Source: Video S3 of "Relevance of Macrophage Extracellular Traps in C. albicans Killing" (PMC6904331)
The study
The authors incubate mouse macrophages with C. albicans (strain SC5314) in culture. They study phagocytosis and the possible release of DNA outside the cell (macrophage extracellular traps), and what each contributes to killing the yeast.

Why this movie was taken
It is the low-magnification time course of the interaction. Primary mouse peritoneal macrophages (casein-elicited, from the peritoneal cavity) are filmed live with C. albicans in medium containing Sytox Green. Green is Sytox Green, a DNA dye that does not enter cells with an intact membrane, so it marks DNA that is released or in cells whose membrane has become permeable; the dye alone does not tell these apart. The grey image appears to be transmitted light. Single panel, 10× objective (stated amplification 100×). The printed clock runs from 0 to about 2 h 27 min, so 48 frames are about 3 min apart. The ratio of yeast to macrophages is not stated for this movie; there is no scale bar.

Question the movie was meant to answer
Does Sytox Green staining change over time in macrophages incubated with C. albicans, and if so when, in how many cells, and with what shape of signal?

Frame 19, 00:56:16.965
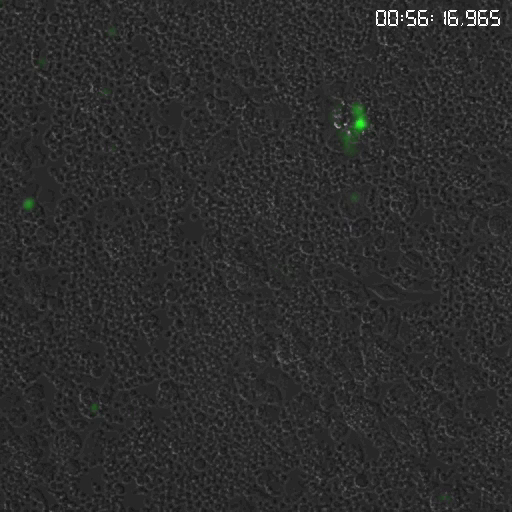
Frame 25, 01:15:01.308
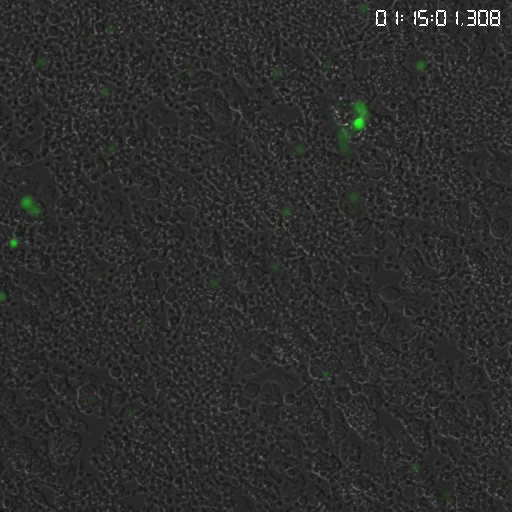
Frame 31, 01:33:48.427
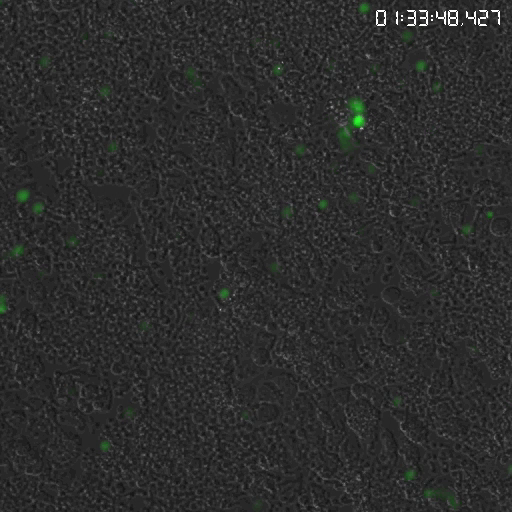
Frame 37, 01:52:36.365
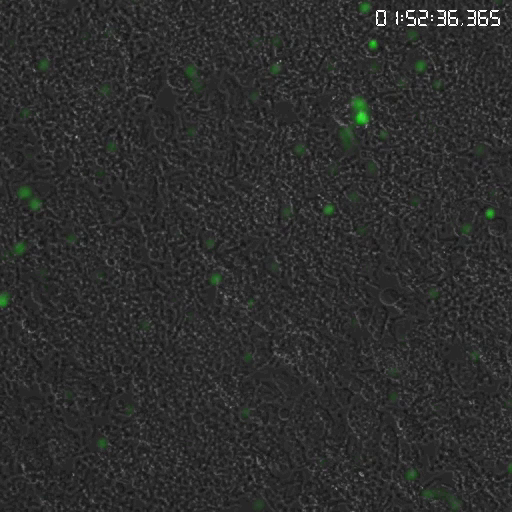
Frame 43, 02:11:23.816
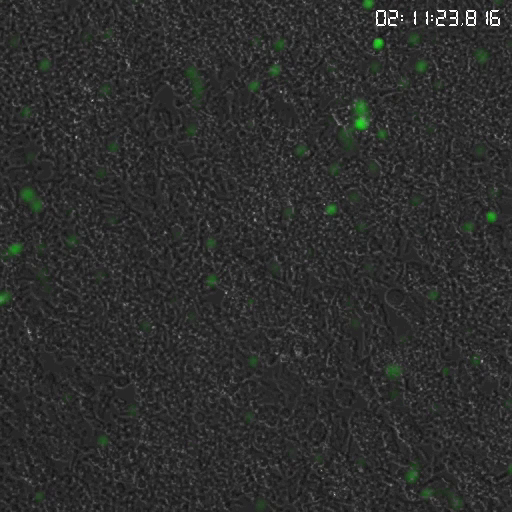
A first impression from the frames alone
A nucleus stays faintly stained for over 90 minutes without filling. Frames: signal appears at about 44 min inside a rounded cell and remains dim into the last part of the movie, while later neighbours become bright within a few frames. Established: a fully breached cell usually loads this dye quickly, and membrane repair can limit leaks. Inference: this may be a small or repaired lesion in a surviving cell, so a faint signal need not mean death. Low DNA content, an out-of-focus nucleus or bleaching balanced by dye entry could also hold it dim.

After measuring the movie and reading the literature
Dim stained nucleus rose fast, then faded
One macrophage nucleus took up a DNA dye in a quick step, stayed dim for over 100 minutes and partly faded, a minority pattern (6 of 47 tracked nuclei) that cannot tell a dead cell from one that resealed.

What this movie cannot do comes first. A second dye, a z-stack or a detergent endpoint would be needed to say whether a dim nucleus belongs to a living, resealed cell. None exists, so survival and death are both untested.

What is seen is one macrophage nucleus below the bright dead cluster. It is unstained for 14 frames, appears at about 44 minutes and stays faintly green to the end, far above blank positions. It did not fill slowly: it reached 92% of its early plateau by its second frame, held that level until about 1 h 34 min, then lost about a third of its peak. The integrated loss is only a fifth, and the spot widens slightly, so blur or spreading explains part of the fade. A one-frame dip at frame 34 is shared by the field.

Being dim is common: 22 of 47 tracked nuclei never become brighter than a similar level. Being dim, quick and not growing is less so: 6 of 47, this cell included. Of 38 nuclei that start dim, 21 go on brightening, 13 hold and 4 fade. That goes against my first reading that the pattern is ordinary, and gives the first reader's contrast some support. The nearby comparison is mixed: one neighbour became bright, two dim ones grew and one stayed flat.

The likeliest explanation remains a permeable, probably dead cell whose DNA gives a low signal. Low plateaus and quick steps are both frequent here, and the nucleus barely moves beside a pale round outline. None of this is decisive: most stained nuclei move little, the patch was smooth before staining, and in an open cell fresh dye should offset some bleaching. A short leak that resealed predicts a step, a plateau and no growth equally well. A continuing slow leak is disfavoured because the signal does not creep up. The blank background looks black-level subtracted, so a weak slow start could be hidden; with a high hidden floor the first step would be much smaller relative to the total.

The other live movie has few stained objects and changes grossly partway, so repetition is untested. The source paper counts positive cells and reports that some stay unchanged for 2.5 hours while others change in minutes; I found no single-nucleus intensity trace. The nearest opened study images infected macrophages cell by cell and scores nuclear dye as death. Repair is published for THP-1 cells after nigericin and for epithelial cells facing C. albicans, not for these cells.

What remains is a small methodological point: dim and bright nuclei are pooled in the positive count.

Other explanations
Probabilities overlap, because optics and chromatin state can apply to a dead cell.
1. Brief leak, then resealing in a living cell (about 15%, raised after the recheck). For: step, plateau, no growth and a modest fade are what a short opening followed by closure would give; this separates the cell from the 21 of 38 dim nuclei that grew. Against: no recovery or spreading recognised. Needs a late second dye, a cytosol-retention dye or a repair marker; none available.
2. Bright nucleus out of focus (about 15%). For: single plane, spot 8.9 px wide against a median of 8.4, slight late widening. Against: integrated signal also low (about 1100-1700, against about 4300-6000 in the bright neighbour). Brighter nuclei are wider (rho 0.55), but black level biases width. Needs a z-stack.
3. Decondensing chromatin or an early trap (about 10%). For: slight late widening while integrated signal falls less than the peak (0.79 v 0.63). Against: area above threshold mostly stays at 67-98 px, no cloud or comet.
4. Continuing slow leak (about 5%). Against: no growth after the plateau. A slow start below the black level is not excluded.
5. Noise or compression (<2%): excluded by blanks and 34 consecutive frames.

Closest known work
Nearest: PMC4888881 (passages opened). Same: live single-cell imaging of C. albicans-infected macrophages with an impermeant nuclear dye (DRAQ7). Differs: dye appearance is scored as death; dim versus bright is not analysed in what I read. Left as new here: only a descriptive count, 6 of 47 nuclei stepping quickly to a dim level and not growing.
PMC6904331 (source, passages opened): same movie; persistent staining reported, no intensity plateaus seen.
PMC8602704 (passages opened): time-lapse propidium iodide in C. albicans-infected macrophages, positive/negative scoring.
PMC12501301 (passages opened): THP-1 cells after a 1 h nigericin pulse, fewer dye-permeable at 21 h, read as pore removal and repair. Different stimulus; flow cytometry.
PMC8755444 (passages opened): epithelial cells repair candidalysin and hyphal damage by ESCRT and lysosome exocytosis; loss of ALG-2 increases death. Different cell type.
PMC10285529 (passages opened): SYTOX/Hoechst stages of neutrophil trap formation, including larger, dimmer nuclei.
PMC8732379 (passages opened): time-lapse macrophage traps, counts of positive cells.
PMC8748731 (abstract and reference passages): gasdermin pores open and close in tens of seconds.

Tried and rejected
Noise: rejected against 300 blanks. Exceptional dimness: rejected by rank. My own first reading, that the whole pattern is common: narrowed, since only 6 of 47 are quick, dim and not growing, and only 5 of 47 lose over 20% of peak. Field-wide fading as the cause: rejected, since 23 of 40 nuclei lit by frames 26-31 rise later and 7 of 40 fall. Width as a focus test: inconclusive. Hidden slow start: not excluded; a floor test weakens the 'quick step' claim if the black level is high. Transmitted-light texture as a sign of death: uninformative. Later-starting cells brighter: no trend (rho 0.18, p 0.22). Video 4 as a repeat: few objects and a display change. Tracks within 35 px of the bright cluster were excluded from the 47; links elsewhere were automatic and not all hand-checked.

